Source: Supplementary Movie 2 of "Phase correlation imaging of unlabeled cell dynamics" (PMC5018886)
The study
The authors use a label-free quantitative phase microscope (SLIM) to film live cells and calculate, at each pixel, how long phase fluctuations stay correlated in time (phase correlation imaging, PCI). Phase is proportional to dry mass density; a longer correlation time means slower local fluctuations.

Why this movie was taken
It goes with the description of time-resolved PCI maps in untreated A549 human lung cancer cells, at 37 °C and 5% CO2. No caption specific to Movie 2 was found; the cell type and colours are inferred from the text and the Movie 1 caption: red, phase image; green, correlation time map. Neither colour is a fluorescent marker. Single panel. For A549 cells the paper gives a 40X/0.75NA objective, 8 frames/s for up to 4 min, each map computed from a sliding set of 100 phase images. The time between movie frames is not stated; no clock or scale bar is visible in the frames shown.

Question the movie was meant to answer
How does the map of correlation times compare with the phase image across the cell, and how do both change over time?

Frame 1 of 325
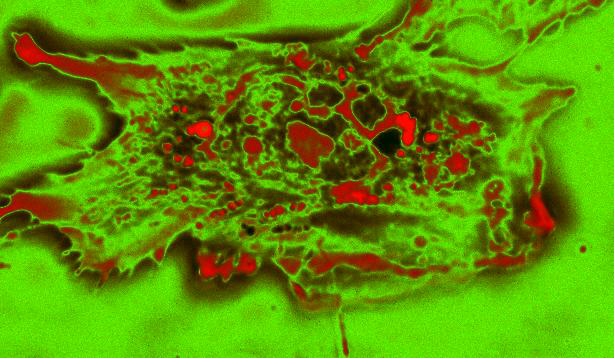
These are presumably A549 cells, a human lung adenocarcinoma line with some alveolar type II-like traits, adherent and untreated. One broadly spread cell fills most of the view, with parts of neighbours beside it. Contrast comes from dry mass, mostly protein and lipid, without any label. In such cells, motors haul vesicles and organelles along microtubules, actin remodels the edge, and smaller structures jiggle thermally and through active forces in a crowded cytoplasm. Correlation time asks how long each spot's mass pattern persists: short where material exchanges quickly, long where it is held or moves slowly.

The cell is flattened and anchored, with tapering extensions, spiky margins resembling retraction fibres, and dense ridges along the lower and far edges that are probably ruffles or folds. Its interior is strongly compartmentalised. Compact dense bodies crowd the central cytoplasm, probably lipid droplets or lysosomes; lamellar bodies are possible, although A549 cells are reported to develop them mainly in long culture [PMC5085087]. The larger central masses could be nucleoli, though the nuclear boundary is unclear. Rounded mass-poor compartments beside a dense curved body may be vacuoles. The correlation map is tied to phase in an unexpected way: it is strongest where phase matches the cell-free medium, as in the thin periphery, and weak both in denser bodies and in mass-poor compartments. Its crisp borders therefore trace phase contours, and strong signal cannot be read simply as slow cellular material. One frame cannot show motion.

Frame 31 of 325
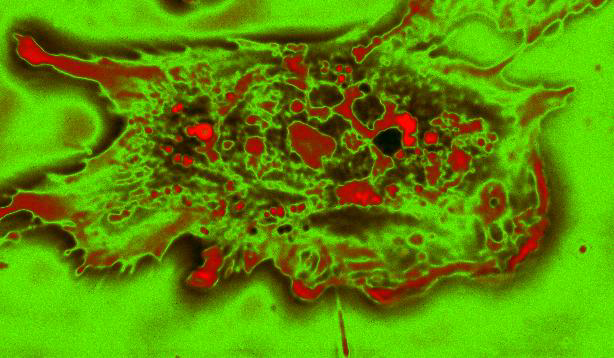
The cell is remodelling its margin while its body stays anchored, which supports reading the dense ridges as membrane ruffles. Along the lower edge, a thin lamella gathers mass at its outer rim and builds a new thick ridge, while the older ridge behind it thins and partly joins it. At the far end, a compact mass spreads into a continuous curved band, and the lobed ruffle farther back condenses into one lobe. Arp2/3-driven actin assembly, with membrane lifting and folding back, probably drives this; thickening may reflect folding more than added protein.

Just behind the far ruffle, small mass-poor compartments appear or become clearer, and a dense body acquires a rounded pale core. These could be macropinosomes, though no cup closure is visible. The large central bodies and vacuoles hold position, while small granules around them rearrange modestly.

The correlation map changes most along this moving margin, where ridge movement itself contributes to the local value.

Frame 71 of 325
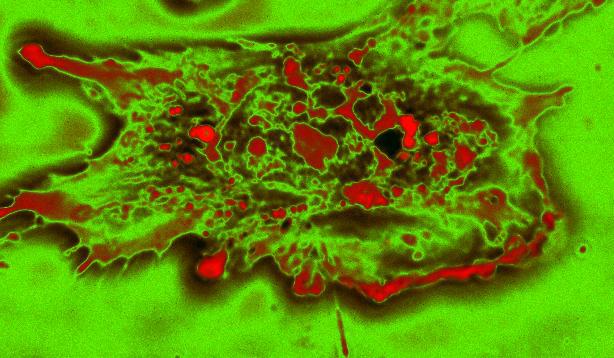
The cell keeps cycling its ruffles, taking down one stretch of margin and rebuilding it. The curved band at the far end first breaks at the corner: its upper part shortens and thins, while its lower part joins the lower-edge ridge in one continuous, thick fold. The corner stays nearly bare, then a small dense spot appears there and grows, with a faint thin lamella ahead of it, until it almost bridges the gap. Probably local actin assembly restarts where the old fold collapsed, while the merged ridge is folded back by retrograde flow.

Midway along the lower edge, folds become arranged as a fan behind a lobe, and the neighbouring ruffle rounds up, suggesting local contraction. The opposite extension's tip pulls back slightly.

The pale core shrinks and its dense surround becomes more diffuse, while the nearby mass-poor compartments lose their closed outlines, so gaps between folds now seem as likely as macropinosomes. Large central bodies stay put; the correlation map again reorganises most beside moving folds.

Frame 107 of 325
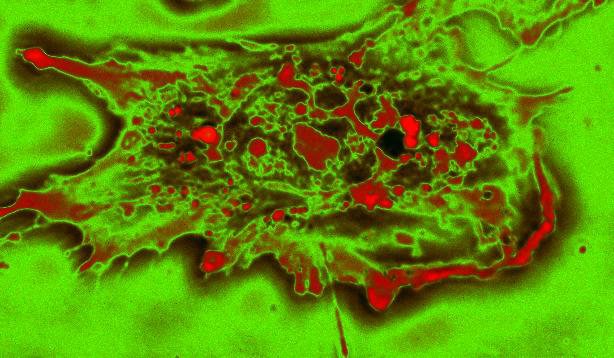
The cell completes the rebuild of its far corner. The small dense spot there lengthens and fuses with the fold curling round the corner; this joined fold stays briefly parted from the lower-edge ridge, then the gap fills. The fold thickens and extends up the far margin while the older fragment above fades. The margin now carries one nearly continuous ruffle, with a thin lamella emerging outside its upper part. Actin assembly probably spreads sideways from the restart site, although lateral folding of existing membrane could look similar.

Farther along the lower edge, the ridge pushes out a lobe that grows steadily into a dense knob, while the neighbouring fan resolves into finger-like folds and the rounded ruffle beyond shrinks around a paler centre.

Behind the corner, a loop of folded margin tightens into a small ring, a plausible macropinocytic cup, though closure is not shown. The nearby pale core persists and regains a crisp outline, favouring a true vesicle over a gap between folds.

Inside, the large central bodies keep their arrangement, but the mass-poor compartment between the dense curved body and the smaller vacuoles shrinks by about a quarter as dense material extends into it. That could be vacuole remodelling or a change of level in focus. The correlation map's borders follow the new folds.

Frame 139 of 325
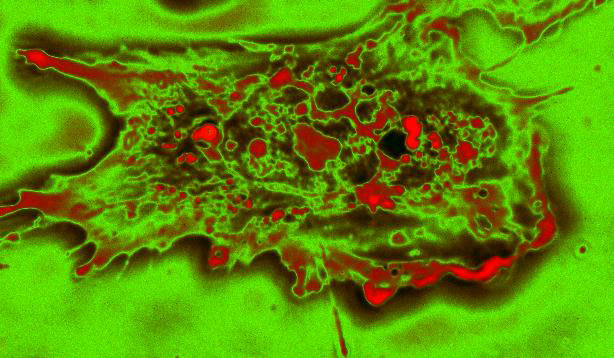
The cell breaks its newly continuous ruffle into separate folds. A faint lamella pushes out below the lower-edge ridge, and mass then gathers into a sinuous, thick segment. The link to the corner thins while the corner condenses into a node and the far-margin fold above it pales. Protrusion outpacing the fold's spread, with local buckling and retrograde flow, probably redistributes membrane and actin; phase alone cannot separate these from added protein.

The small ring behind the corner fades, weakening its reading as a closing macropinocytic cup. Another appears beside the far-margin fold and persists, while a pale, round compartment sharpens beside the knob; both could be macropinosomes, though no closure is visible. The older pale core stays crisp, as a true vesicle should.

Near the neighbour contact, a new dense fold forms and curls, so ruffling is not confined to the free edge.

The large central bodies creep slightly toward the ruffling end with little change in arrangement. Around them the vacuoles are being rebuilt: the middle compartment loses another quarter of its area to dense material, while a second, below the darkest vacuole, gains a clear curved boundary. Correlation borders again track the shifting folds, where edge displacement may dominate the local value.

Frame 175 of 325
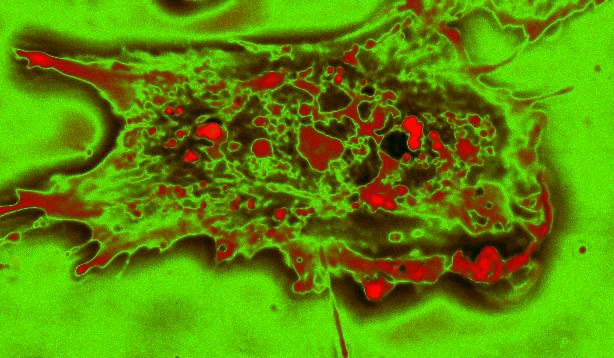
The cell pulls its lower ruffle back and starts a fresh protrusion outside it. The sinuous ridge shortens, thickens and bulges toward the cell body as a lobed mass, then nearly separates from the flatter fold beside it. Meanwhile a faint lamella with concentric arcs spreads outward beyond the corner. Retrograde actin flow and myosin contraction probably compact the old fold while Arp2/3-driven assembly builds the new sheet; mass concentrates by folding, without needing new protein.

The corner node first separates from the ridge, then rejoins it and stretches up the far margin as a thin band, while the older fold above fades and shifts inward.

The ring beside that fold opens into an angular, triangular outline, so it now looks more like a gap between folds than a macropinosome. The round pale compartments near the knob and behind the corner persist, as vesicles could.

Inside, the middle mass-poor compartment shrinks by a further third within its dense surround, so the vacuole field keeps remodelling while the large central bodies only drift slightly toward the ruffling end. The correlation map gains curved borders in the new lamella, probably reflecting its advancing folds as much as internal dynamics.

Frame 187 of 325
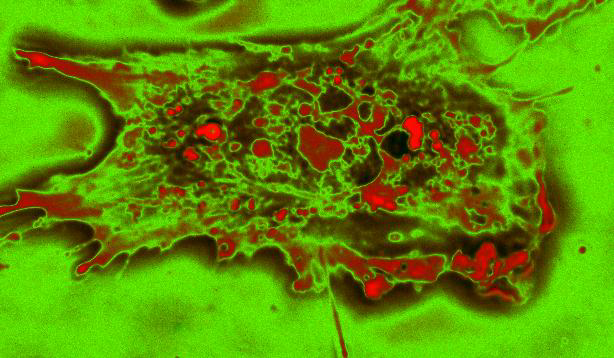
The cell turns the fresh lamella beyond its corner into a new ruffle, repeating the cycle seen earlier: a thin sheet extends, then its outer part gathers mass. The faint arcs first blur into a diffuse patch, then sharpen into a short, wavy dense ridge well outside the older lobed fold. Arp2/3-driven assembly probably built the sheet, and its front then lifted or buckled back. Because the ridge forms near the outer rim rather than growing out from the old fold, simple spreading of that fold is less likely.

Before this ridge becomes distinct, the link between the lower fold and the far-margin fold thins and breaks at the corner. The far-margin fold then thickens at its lower end into a wedge, as if its membrane were drawn together once released, while the lobed fold opens an internal cleft.

The pale compartments behind the corner lose contrast, weakening their reading as persistent vesicles. Central bodies stay anchored, and the correlation borders reorganise mainly around the new ridge and the broken link.

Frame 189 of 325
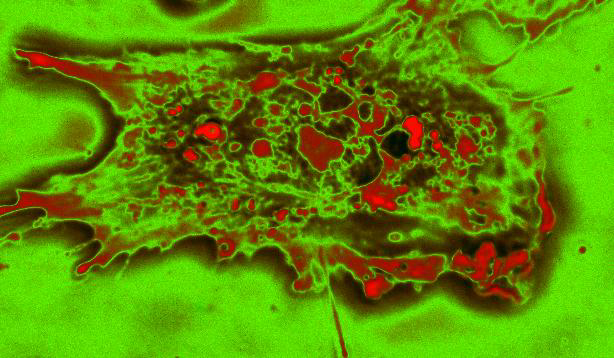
The cell holds its arrangement over this very short interval. The gap between the lower fold and the lobed fold near the corner stays open, the new outer ridge remains in place, and the far-margin fold keeps its wedge shape. At most, the cleft within the lobed fold becomes slightly clearer, too small a change to call further splitting. Ruffle turnover, probably set by actin assembly and retrograde flow, is therefore slow relative to this interval.

The dense bodies, vacuoles and most granule outlines also keep their positions, so there is no sign of directed transport here. For the single frame 188, phase contrast falls to about 60% across the whole cell and then recovers at once. No cell loses and regains dry mass that way; this is one faulty phase image, from acquisition or reconstruction. It probably also enters the correlation calculation, because the map stepped up across the cell nine frames before it and does not jump at the fault itself. Each map thus appears to use images from before and after the frame shown, so the stability of its borders here cannot by itself show that the underlying molecules are still.

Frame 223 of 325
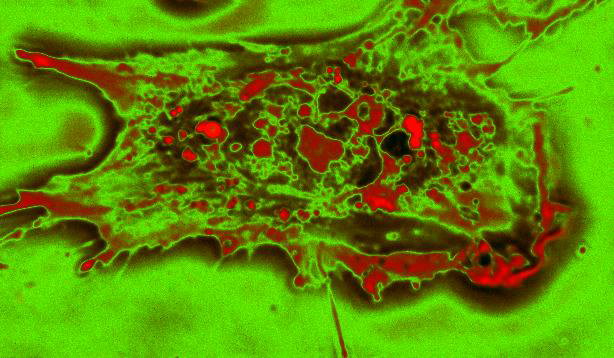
The cell reseals its corner ruffle while starting another protrusion outside it. The outer ridge merges with the lobed fold behind it, and the gap to the lower fold narrows into a bridge. The merged fold then sends a tapering arm around the corner that meets the far-margin fold, itself lengthening upward as a thin band. Retrograde flow probably carried the ridge back into the older fold.

A faint lamella spreads beyond the far margin, and late in the interval, short dense ribs cross it outward from the fold. These could be buckled membrane or actin bundles; phase cannot tell which.

The cleft in the lobed fold first widens as a tall slit between the merging folds, then rounds up by about frame 220 into a sharp, mass-poor compartment. In macrophages, most macropinosomes form when adjacent ruffles collide [PMC8355319], so sealing of trapped medium is plausible here, though closure itself is not shown. Two small pale compartments behind the corner sharpen, probably vesicles. The lower-edge knob narrows.

Inside, one dense body elongates obliquely, and the dense surround closes further on the shrinking middle vacuole, leaving a small pale core; a narrow mass-poor crescent widens on its other side. Correlation borders follow the rejoined folds. The whole-cell step in the map reverses nine frames after the faulty image, so it was not a cellular response.

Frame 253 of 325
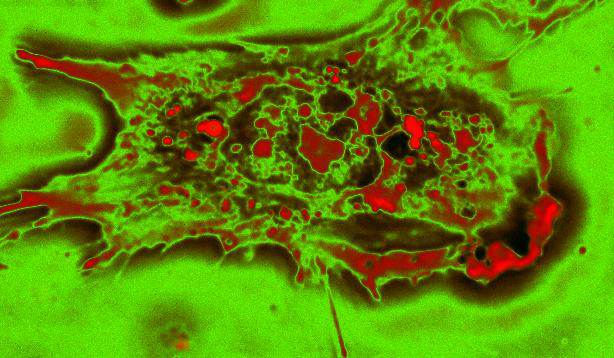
The cell gathers its corner ruffle into one thick, curved fold while the far-margin fold thins away. The arm from the lobed fold first fuses with the base of the outward rib; the space between them then fills, and the joined mass broadens and gains phase. Meanwhile the far-margin band shortens from its upper end, and its link to the corner narrows until almost broken. Retrograde flow and contraction probably pile lamella into the corner, though phase cannot separate folding from added material.

The round compartment in the lobed fold stays compact and sharp while its surroundings reshape, and smaller mass-poor compartments become clearer beside it. That favours a macropinosome over an open cleft, but closure is still unseen. These compartments perforate the bridge to the lower fold, whose knob tapers to a point, perhaps under retraction.

In the centre, the middle vacuole is nearly obliterated: its pale core loses its outline as the dense surround fills in. The crescent between that dense body and the darkest vacuole opens into a broad mass-poor compartment. The dense partition may be shifting from one side to the other, or fluid may be redistributing between vacuoles; a focus shift could contribute. The darkest vacuole itself holds. Correlation borders follow the thickened corner, so edge movement still contributes there.

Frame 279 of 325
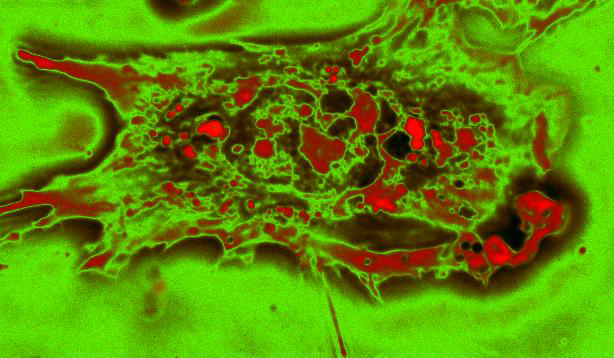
The cell breaks its corner fold away from the far-margin fold and curls the free end into a broad, mushroom-like head. The link thins until no dense connection remains, while the head first hooks toward the cell body and then spreads outward. Pale slits open inside it, and a thin rim appears on its outer side. Actin-driven protrusion with membrane folding back on itself probably makes this shape; the slits could be spaces between folds or early macropinocytic cups. Farther along, the same fold rounds into a lobe.

The far-margin fold persists as a detached rod, while a faint lamella advances beyond it and the rib above fades, consistent with renewed protrusion there. The lower-edge knob thins to fine spikes resembling retraction fibres.

In the bridge, a second round, mass-poor compartment sharpens beside the older one from about frame 257, and the two stay side by side while the smaller ones on either flank fade or disappear. The survivors strengthen the macropinosome reading, although closure remains unseen.

In the centre, a dense body now fills the former middle vacuole, and the compartment on its other side has grown large. The central bodies keep their arrangement. Correlation borders follow the new head and lamella, so moving edges still contribute.

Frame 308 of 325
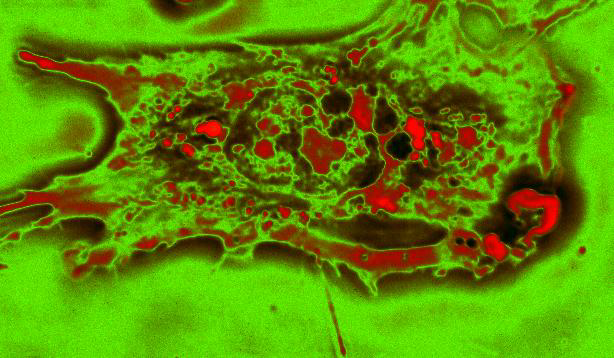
The cell turns the faint far-margin lamella into a new ruffle, repeating its sheet-then-fold cycle. The sheet's rim first gains mass diffusely, then condenses into a small node that grows quickly and sends arms both ways: one toward the neighbour contact, the other down to the persistent rod, which it nearly joins. Below the node, the rim draws in toward the rod, so retraction and back-folding of the sheet probably supply much of this mass, with local actin assembly contributing.

At the corner, the mushroom-like head hollows into a thick hook. Its slits merge into one irregular, mass-poor space, which favours gaps between folds over early macropinocytic cups. The stalk linking it to the rounded lobe thins into fragments, probably as its membrane is redistributed. The two round compartments beside the lobe remain distinct, still consistent with macropinosomes.

The opposite lower extension spreads into a lobed fold. Central bodies stay anchored, while correlation borders follow the new rim and hollowed hook.

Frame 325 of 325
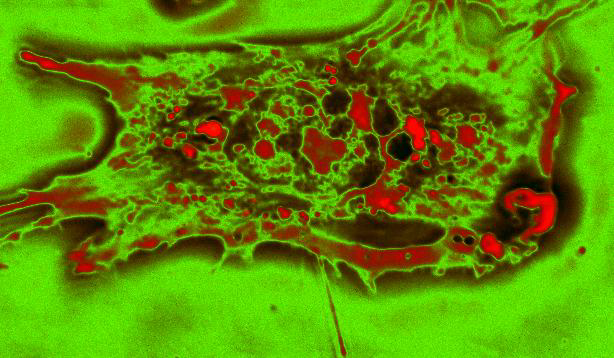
The cell completes its far-margin ruffle by joining the new node to the older rod. The faint rim outside the rod draws in against it, the gap fills, and one continuous dense fold forms; the node then sharpens into an outward point while its arm toward the neighbour contact thins. Collapse of the sheet onto the old fold, probably by retrograde flow, explains this better than lengthening of the rod alone. The point may mark an adhesion or an actin bundle resisting retraction.

The corner hook stays thick, but a small slit opens within its inner arm, and the stalk remnants separate further from it. The two round compartments beside the lobe persist, as macropinosomes could, still without visible closure. The opposite lower extension condenses into compact lobes.

Large central bodies hold their places while nearby granules rearrange modestly. The correlation map's borders follow the joined fold. In the interior they still outline dense bodies and vacuoles alike, because the map remains strong where phase matches the medium and weak above or below it; it therefore tracks phase contours rather than density itself.

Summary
This presumably A549 cell stays spread while continually rebuilding its ruffling end. No clock is shown, so times are frame numbers. Ridges along the lower and far margins join into a nearly continuous ruffle by frame 107, then break into folds. A thin lamella spreads beyond the corner by 175 and becomes a new ridge by 187. The ridge merges into the older fold by 223, which thickens into one curved mass by 253, detaches and spreads by 279, and hollows into a hook by 308. By 325 another lamella has collapsed onto the far-margin rod. Arp2/3-driven assembly, retrograde flow and membrane folding probably drive this cycle, but none was labelled.

Elsewhere, the lower edge changes from ruffled to partly smooth, concave arcs between spikes, and the upper trailing extension thins. The large central bodies and darkest vacuole persist, but the other vacuoles do not all hold: one shrinks steadily from about frame 71 and is gone by 253, while another opens beside it and enlarges through 308.

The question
The map is not a copy of phase, but it depends strongly on it. It is strongest where phase matches the cell-free medium and falls off both in denser bodies and folds and in mass-poor vacuoles. In the interior this relation is strong throughout (rank correlation about −0.8 between map strength and distance from the medium's phase), and Movie 1 shows it too (about −0.65). The map's crisp borders are therefore largely phase contours. At matched phase, it varies only weakly with visible movement. Both signals change most at ruffles, the map up to about twice as much as in the interior, with borders following the moving folds.

Three things limit the answer. First, this dependence may come from noise, offset or display, and halos in this kind of imaging can push phase below the medium's level [PMC5364506]. Second, a faulty phase image at 188 lifts the map from 179 to 197, so each map appears to span about 19 movie frames. A similar fault in Movie 1 spans 100, the stated number of images. If Movie 2 also used 100, its frames lie about five images apart and it lasts roughly three and a half minutes at 8 images per second; that is an inference. Third, without separate maps and a scale, correlation times cannot be quantified or assigned to molecules.

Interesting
First, the interior drifts toward the ruffling end by about a fifth of the large central body's width, mostly before frame 187, while debris beside the cell stays fixed and that margin gains little ground. This could be cytoskeletal repositioning before migration. I am confident of the shift and unsure of its cause. Track a nuclear label with and without myosin or dynein inhibition.

Second, a cleft between merging folds rounds into a mass-poor compartment by about frame 220; a second appears beside it near 257, and both last to 325. They may be macropinosomes; confidence is moderate because closure was never seen. Test with fluorescent dextran, a membrane label and EIPA.

Third, one vacuole vanishes as its neighbour grows across a dense partition. The exchange is clear in phase, but movement of the partition, fluid transfer and a focus shift all remain possible. Image a lysosomal or endosomal membrane label in three dimensions.

Fourth, lamellae repeatedly collapse onto older folds while part of the lower edge forms concave arcs between spikes. This could reflect protrusion-dominated and tension-dominated margins in one cell. The pattern is clear; the mechanism is a guess. Image LifeAct, paxillin and myosin II, then inhibit Arp2/3 or ROCK.

